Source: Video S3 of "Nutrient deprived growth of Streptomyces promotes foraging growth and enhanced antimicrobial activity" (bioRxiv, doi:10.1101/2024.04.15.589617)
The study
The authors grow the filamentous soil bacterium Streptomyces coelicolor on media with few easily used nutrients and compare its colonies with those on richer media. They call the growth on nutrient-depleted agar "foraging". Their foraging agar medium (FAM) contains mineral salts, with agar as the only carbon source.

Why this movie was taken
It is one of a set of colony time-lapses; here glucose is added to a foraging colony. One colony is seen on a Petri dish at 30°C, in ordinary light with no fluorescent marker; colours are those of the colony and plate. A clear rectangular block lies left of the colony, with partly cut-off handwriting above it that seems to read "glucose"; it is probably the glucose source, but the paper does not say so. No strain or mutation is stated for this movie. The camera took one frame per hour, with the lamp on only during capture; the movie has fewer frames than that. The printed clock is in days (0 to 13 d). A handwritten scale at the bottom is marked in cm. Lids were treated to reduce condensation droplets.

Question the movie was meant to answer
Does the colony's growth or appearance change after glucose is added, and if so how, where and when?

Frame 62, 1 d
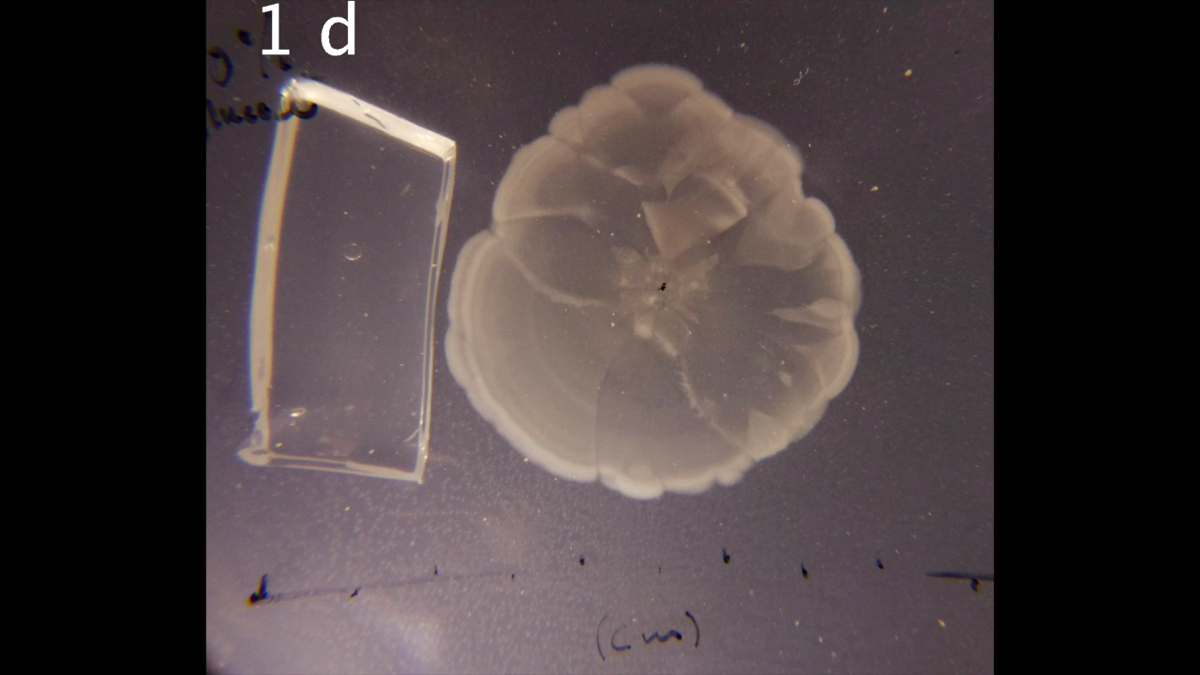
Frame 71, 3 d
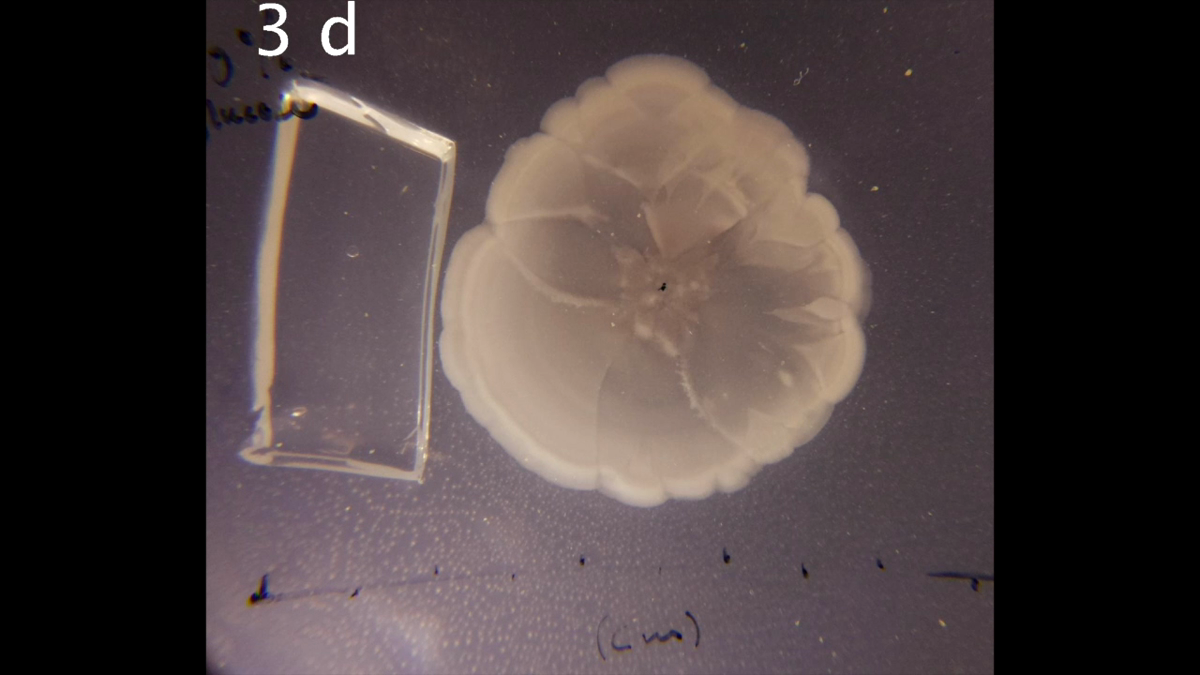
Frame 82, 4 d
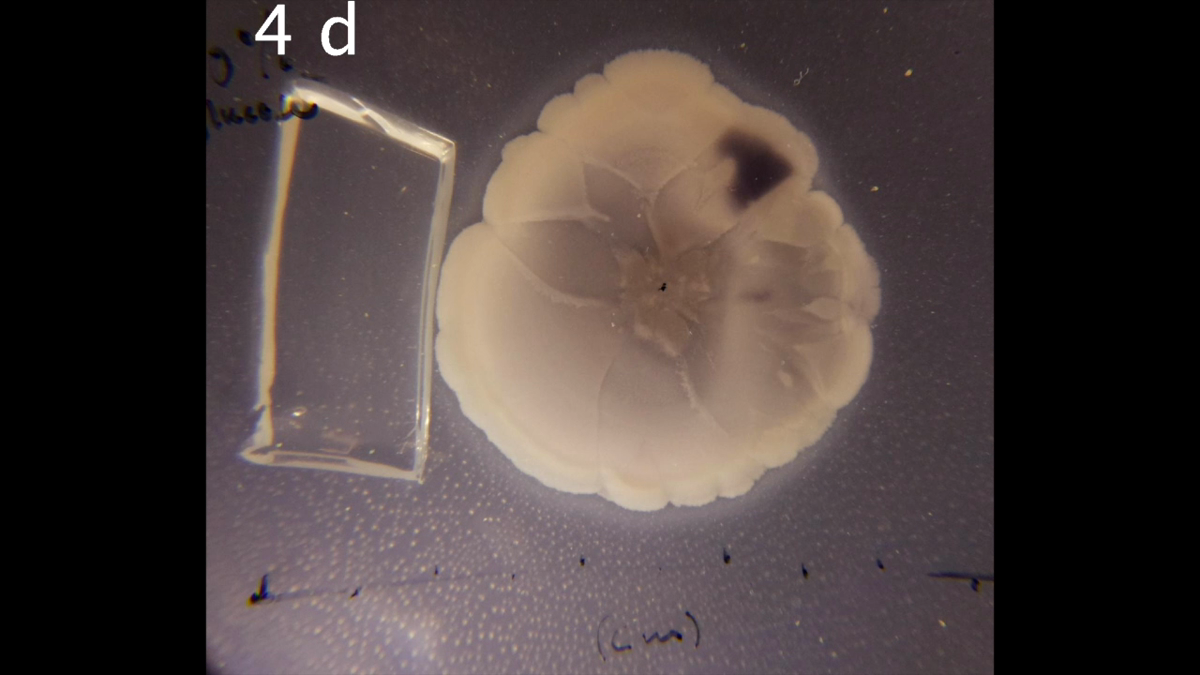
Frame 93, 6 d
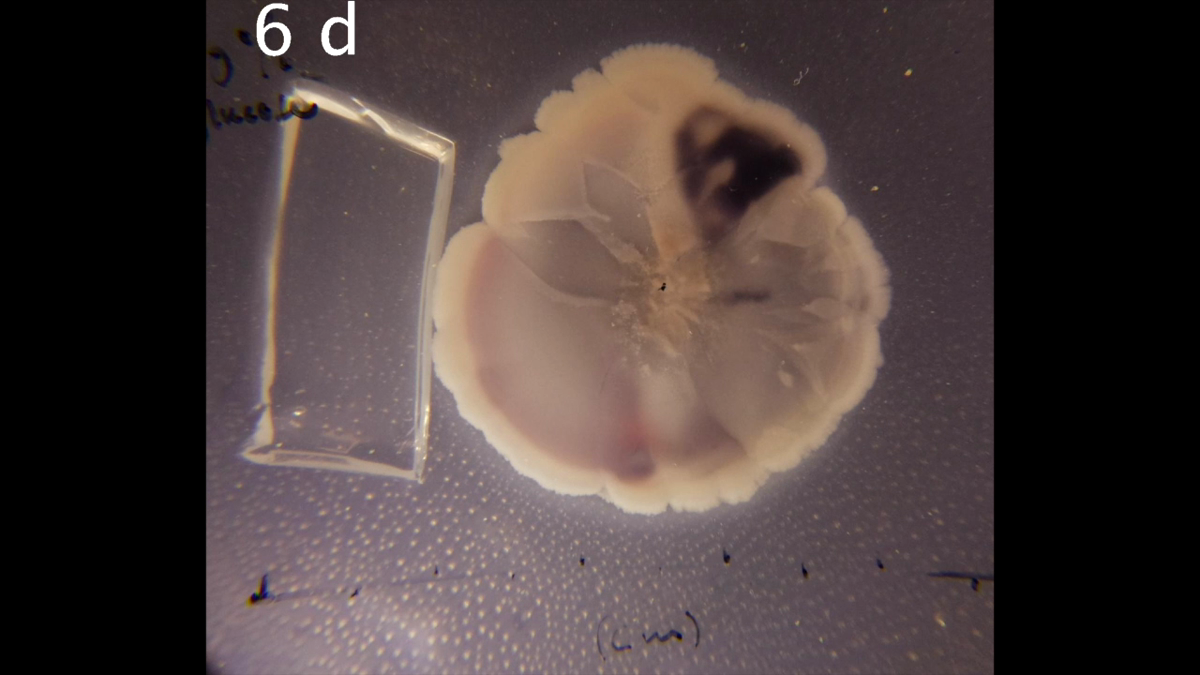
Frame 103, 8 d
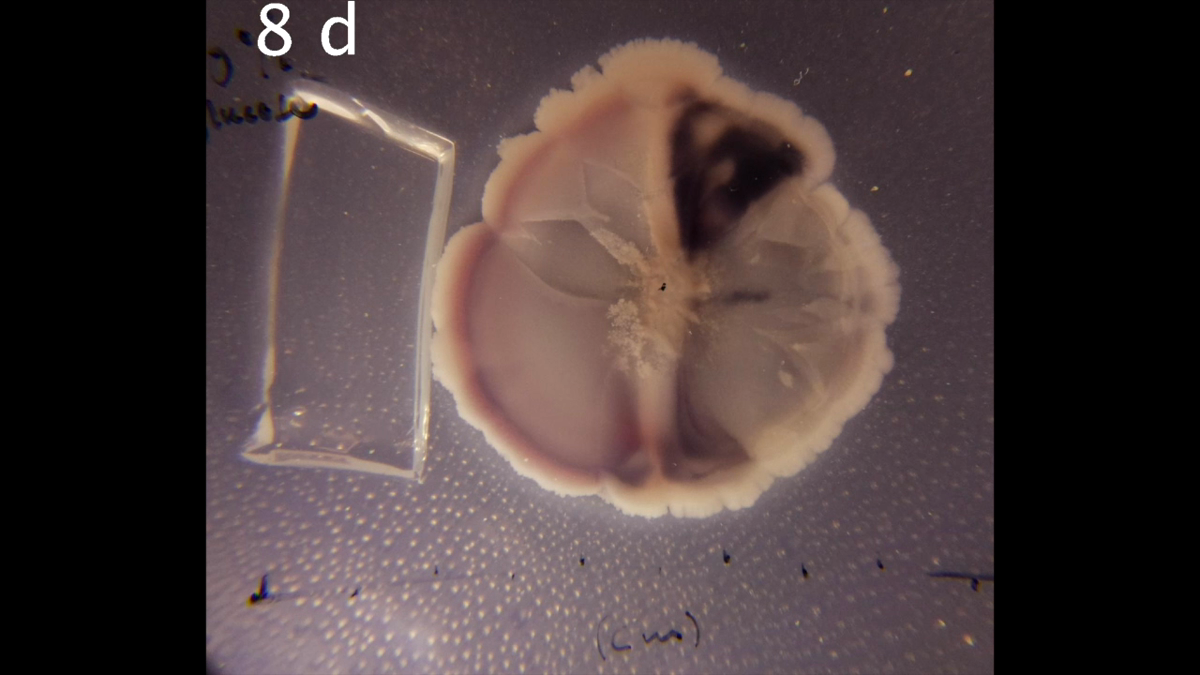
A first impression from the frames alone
A nearly straight clearing front moves through existing mycelium toward the block, then halts. Frames: between about 3 and 6 d a pale crest crosses the far half and leaves clearer mycelium behind it. By frames 80-82 it is a fairly straight line across several sectors, roughly parallel to the block edge and not concentric with the colony margin. It slows and by 8 d ends at the pale spoke through the centre. Inference: a front that moves toward a source and then stops could be a retreating edge of glucose availability. Sugar first shared through the colony (equal thickening at 1-3 d) would be used up farthest from the block, and the edge would settle where continuing supply balances consumption. This one idea would link the equal early thickening, the late far-side clearing, the halt and the later division into two halves. pH, oxygen or lysis fronts remain possible.

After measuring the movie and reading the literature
Fading front crosses a glucose-fed colony, then stops
In the one colony filmed beside a block that is probably glucose, a bright band followed by fading swept in from the far side after about three days and stopped near the middle, about when the near half faded too; sugar running out far from the block could explain it, but no sugar was measured and the cause is untested.

The cause of this front cannot be tested with the material available: there is one glucose colony, no plain-agar block, no block removal, and no glucose, pH or viability measurement. What follows separates what is seen from what is inferred.

Seen. The first reader's front is real in that one colony. On 7 of 7 kymograph rows a bright crest leaves the far margin at about day 3-4, crosses roughly 1 cm of existing mycelium toward the block, and leaves dimmer mycelium behind. The decline runs inward in 5 of 5 far-side directions and 0 of 5 block-side directions. It moves at about 3.5 mm per day on day 5 and is almost still after day 8, about 1.65 cm from the block. It is close to straight on days 5-6.4. Drift is below 1.1 pixels; bare agar dims about 10% and partly recovers, which cannot make a moving crest.

Four results narrow the reader's account. The front matches the block's distance better than the far margin in only 4 of 7 contours, and by day 7.7 it clearly follows the margin. Early thickening is graded, not equal. Blue falls more than red behind the front, so pigment contributes. And the near half also dims, almost at once, on days 6.6-7, as the far front slows; the pale stripe lies between two regions that have both changed.

Inferred. Far-side red brightness ends near its pre-glucose value, with a median 3% of the gain kept (13-24% in two patches away from a dark streak) against 58% in the near half, and the far margin keeps advancing. This fits, without proving, a return toward foraging as glucose runs out far from the source (about 45%). A diffusion-and-uptake model came near the observed timing in 1 of 12 parameter sets, but its edge keeps creeping and bulges the opposite way. A steady supply balance is therefore not supported as the reason for the halt. Acidification, cell death and another limiting nutrient remain open.

None of the 3 other movies shows the front: the tryptone colony darkens nearly at once and the unfed colony shows only its outward margin. They are contrasts, not matched controls.

The paper reports only raised growth and pigment; Figure 2E shows day 0 and day 12. The nearest known work has outward waves of gene expression in S. coelicolor colonies; what is left as new is the inward, halting opacity front after a nutrient block is added. I found no report of it in the searches made.

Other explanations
1. pH or overflow-acid front (about 20%). FOR: FAM has ammonium sulfate and little phosphate; S. coelicolor citA, acoA and several bld mutants acidify their medium; the near side turns pink-red and parts of the far side dark purple (actinorhodin colour depends on pH: established knowledge). AGAINST: wild-type M145 shifted pH little on R2YE. Untested here.
2. Programmed cell death, lysis or a developmental wave (about 15%), perhaps set off by depletion. FOR: prodiginines accumulate in dying zones; Streptomyces develops in lateral waves. AGAINST: the published waves are centred on colonies or circles and do not involve an external sugar source. Viability untested.
3. Another nutrient or oxygen used up under glucose-driven growth (about 12%). AGAINST: does not by itself say why the far side goes first. Untested.
4. Pigment masking rather than clearing (contributory). FOR: greater blue loss. AGAINST: red falls too, and a crest precedes it.
5. Lighting, condensation or camera artefact (under 3%). AGAINST: local, under 1.1 px drift. The agar brightness shift is real but global.
6. Sector genotype alone (under 5%). AGAINST: the front crosses sector boundaries, though the dark upper-right sector is sector-specific.

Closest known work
NEAREST: PMC8262882 (passages read): S. coelicolor colonies show waves of antibiotic and developmental gene expression radiating outward, altered by external gradients. Same: gradient-influenced waves across a colony. Differs, and what is left as new: an inward, source-facing front of opacity change in an already established colony after adding a nutrient block, and its halt.
PMC1249576 (passages read): S. antibioticus growth islands spreading inward from circle edges after an early death round. Differs: within hours, no external source.
PMC6087738 (passages read): prodiginines mark dying S. coelicolor mycelium; possible mechanism; spatial pattern there is vertical.
PMC5207766 (passages read): S. venezuelae exploration promoted when yeast depletes glucose. Differs: other species, outward expansion, no reversion front.
PMC12323332 (passages read): medium acidification by S. coelicolor mutants; supports the pH rival.
PMC6976561 (search opening only): fungal mycelium staying or migrating to a bait; remote analogy.
PMC12175524 (search opening only): wave-like sporulation in Kitasatospora triggered by a neighbour's lydicamycins.
Full texts were not read.

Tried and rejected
Per-row tracking for front shape jumped between features, so its shape statistics were dropped for half-decline contours; one contour script crashed first. The near-margin detector jumped to another edge after frame 80 (x 445 to 498), so the near margin is only shown to be still from frame 70 to 80. First simulations (6 sets) used uptake too strong for glucose to persist over the far side; of 12 weaker sets one came near the observed timing, and none was shown to halt where the front does. The reader's 'equal early thickening', 'parallel to the block' for the whole course, 'halt = supply balances consumption' and pure clearing were not upheld. S2 and S4 colonies differ in size, age or food, so they are contrasts, not matched controls.

